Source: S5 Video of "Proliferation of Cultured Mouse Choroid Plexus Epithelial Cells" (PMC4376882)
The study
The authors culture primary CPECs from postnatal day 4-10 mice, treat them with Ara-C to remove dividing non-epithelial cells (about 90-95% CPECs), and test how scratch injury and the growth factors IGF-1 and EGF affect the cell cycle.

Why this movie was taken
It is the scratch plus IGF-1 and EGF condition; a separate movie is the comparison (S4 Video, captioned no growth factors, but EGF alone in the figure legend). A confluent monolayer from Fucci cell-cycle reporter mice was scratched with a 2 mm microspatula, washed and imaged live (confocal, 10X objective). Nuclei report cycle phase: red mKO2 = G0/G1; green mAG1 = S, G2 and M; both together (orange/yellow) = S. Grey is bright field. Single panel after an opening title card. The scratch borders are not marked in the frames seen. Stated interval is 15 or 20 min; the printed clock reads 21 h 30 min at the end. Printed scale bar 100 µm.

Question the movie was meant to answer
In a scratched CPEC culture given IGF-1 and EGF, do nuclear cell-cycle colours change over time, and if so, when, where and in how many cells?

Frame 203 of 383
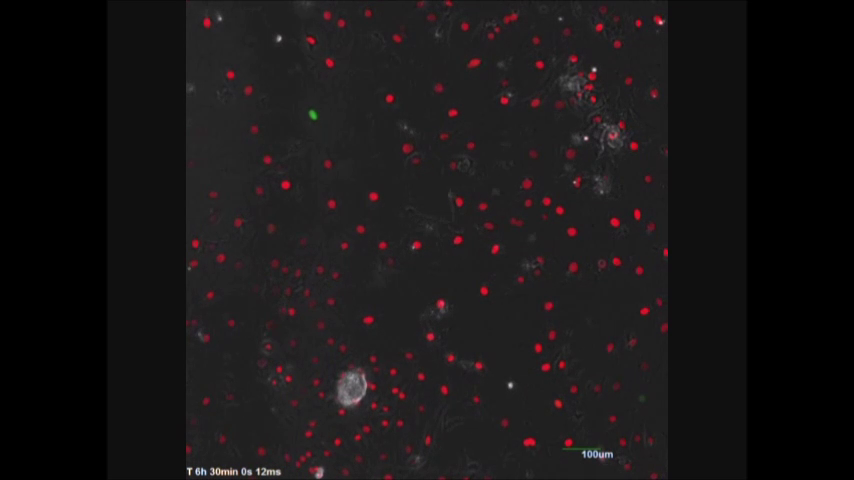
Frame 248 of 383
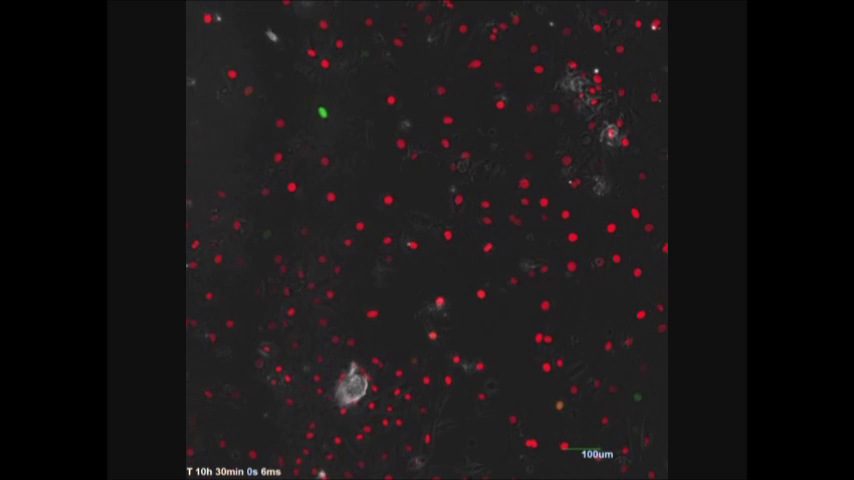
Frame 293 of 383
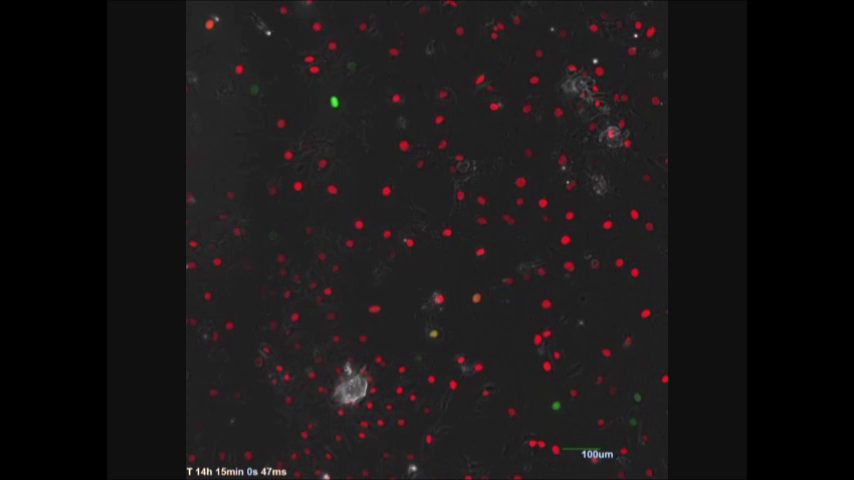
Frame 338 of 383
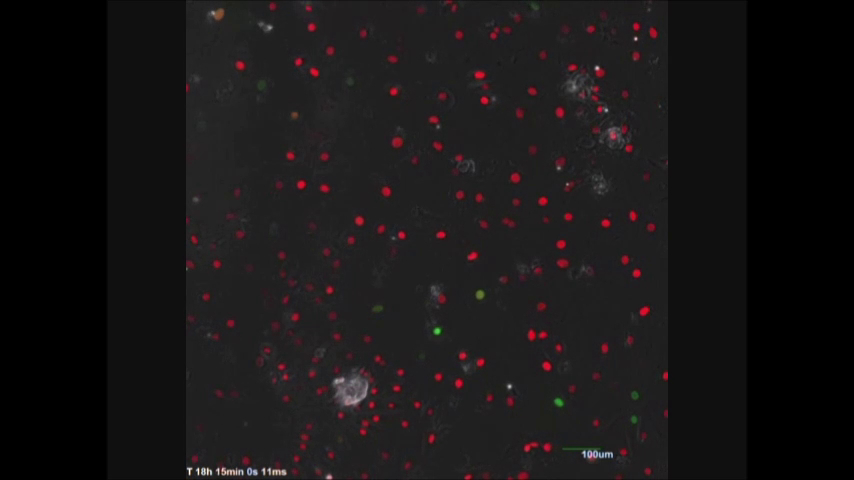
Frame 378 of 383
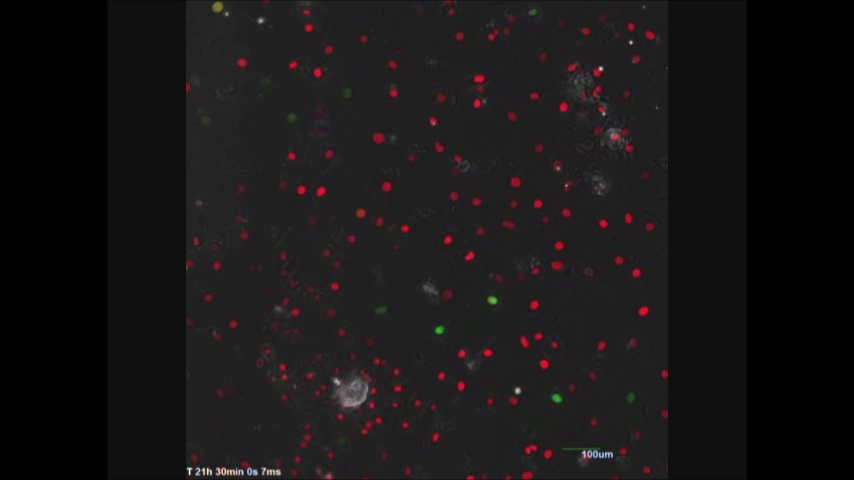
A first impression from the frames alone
The cell rounds up and loses mAG1 as a single outline, with no visible furrow or daughter pair: possible mitotic slippage or failed cytokinesis. The nucleus is bright and compact at 15 h 30 min. At 16 h 30 min the cell is one refractile ring with mAG1 spread off-centre inside it. At 17 h 15 min the single ring remains but mAG1 is almost gone, and by 18 h 15 min the ring has collapsed. In a normal division, geminin loss should be closely followed by two rounded daughters and then two mKO2 nuclei. None is resolved in over 4 h afterwards, and only one faint mKO2 patch builds nearby. Inference: mitotic exit without cytokinesis is possible, which would make a binucleate or tetraploid cell. Division between frames with very dim daughters, or death, is equally open.

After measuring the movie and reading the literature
Dividing cell's daughters were not seen
One cell in a scratched mouse choroid plexus culture rounds up, loses its green division marker within about an hour and flattens again without two daughters being seen; one cell that the authors say divided normally also shows no clear pair in their video, so this is not good evidence that division failed.

The needed tests, counting nuclei, measuring DNA, or imaging a membrane label every few minutes, cannot be done on this movie, and I did not calibrate it with a simulated dim pair. So whether this one cell divided is not settled. What can be judged is whether the movie supports failed division; it does not.

The cell is real. A bright mAG1 nucleus stays compact until 16:00. At the next frame shown, 16:30 (16:15 is missing), the cell is a rounded ring with green spread through it. Green is almost gone at 17:15 while a control nucleus and the bright field hold steady. The outline is one smooth ring in 4 of 4 frames from 16:30 to 17:15. By 17:30 it has flattened, sooner than the first reader could tell, into a shape that could be one spreading cell or two. Dim mKO2 is there from then on and becomes one compact spot by 19:30, about 14% as bright as a typical red nucleus. A second dim patch below was there before mitosis.

The first reader assumed that a normal division would show two rounded daughters and then two mKO2 nuclei. The white-arrow cell of S2/S3, which the authors call a completed division, does not in the videos: green disperses at 12:00-12:15, is gone at 12:30, no rounded pair is visible, and red rises clearly only around 19:00 as one patch. Two nuclei are marked only in the magnified Fig 2B.

That example is 1 cell, and its normality rests on the authors' label. The other author-labelled cell followed in S2 loses green without rounding. Also, the S5 cell regains red within about 15 min, not hours, and its ring is crisper, so a pair might have been easier to see. These points count against my reading, and I lower ordinary mitosis with unresolved daughters to about 65%, with failed cytokinesis at about 20%.

Slippage is unlikely because rounding lasts 90 min at most. Death is unlikely because the cell flattens in place without fragments. Normal timing cannot exclude failed cytokinesis (hepatocytes), and incomplete cytokinesis is known in Fucci osteoclast precursors. The paper does not discuss this cell. Cause, cell identity and any effect of scratch or growth factors are untested.

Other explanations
Failed cytokinesis or furrow regression (binucleate cell): about 20%. For: no pair resolved, one compact mKO2 spot at the end, early mKO2 return unlike the example. Against: it rests only on not seeing a pair, and 1 of 1 comparable author-labelled division also shows no clear pair in the video. Normal timing does not exclude it, because hepatocyte endomitosis has normal mitotic timing.

Mitotic slippage: about 3%. For: mAG1 loss inside one outline. Against: rounding lasts at most about 90 min, whereas slippage follows prolonged arrest (established knowledge).

Death or detachment: about 5%. For: a refractile ring and sudden signal loss. Against: no blebs or fragments at any sampled time, the cell flattens in place, mKO2 appears at the site.

Focus, bleaching or splice artefact: about 2%. Control nucleus and whole-field bright field are steady. One time point (16:15) is missing, but it precedes the end of the green signal by an hour.

The later compact mKO2 spot belongs to another cell: not excluded, compatible with any of the above, and it would remove the single spot as evidence.

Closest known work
PMC4376882 (opened, source; nearest): same cells, reporter and scratch; Fig 2B shows a green, dark, dim red sequence that the authors read as two daughters. It differs in being another cell, without added growth factors, with later mKO2 return and longer follow-up. What is left as new: only that this one S5 cell rounds and exits without a resolved pair, which is not a finding in itself.

PMC4751386 (opened, passages): Fucci mouse monocytes under RANKL become polyploid partly by incomplete cytokinesis. Same reporter and the outcome proposed here; a different cell type, and there demonstrated.

PMC11090133 (opened, passages): human hepatocyte organoids; endomitosis has normal mitotic timing with late furrow regression, 5-8% of M phases in the passage read. Tubulin and membrane markers were used.

PMC4844753 (abstract only): binucleated lactating mammary cells from cytokinesis failure.

PMC6703715 (abstract only): wound-induced endocycle in fly epithelium, where mitosis is blocked, unlike here.

Searches for choroid plexus binucleation or cytokinesis failure gave no direct hit; absence of a hit is not proof.

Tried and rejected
Bleaching and global focus change: rejected by a stable green nucleus and whole-field bright field.

Second dim red patch below the site as the other daughter: it was present before mitosis.

Green nucleus appearing at upper right near (350,85) as a daughter: it is first seen at 16:45-17:00, before the mother loses mAG1, and gains rather than loses green.

Two-peak test on red: two at 18:30-18:45, one at the other sampled times; at 3-4 grey levels this is within compression noise and supports neither reading.

Automatic red measurement of the S2 example cell in a fixed box was contaminated by neighbours and replaced by tracked boxes, where earlier maxima of 11-15 against 7-10 are noise.

A second author-labelled division in S2 (yellow arrowhead) loses green over roughly 17:30-19:15 without visible rounding. This is counted against using the S2/S3 cells as a uniform standard; its fate was not measured.

Not run: a simulated dim pair to calibrate what could be resolved.

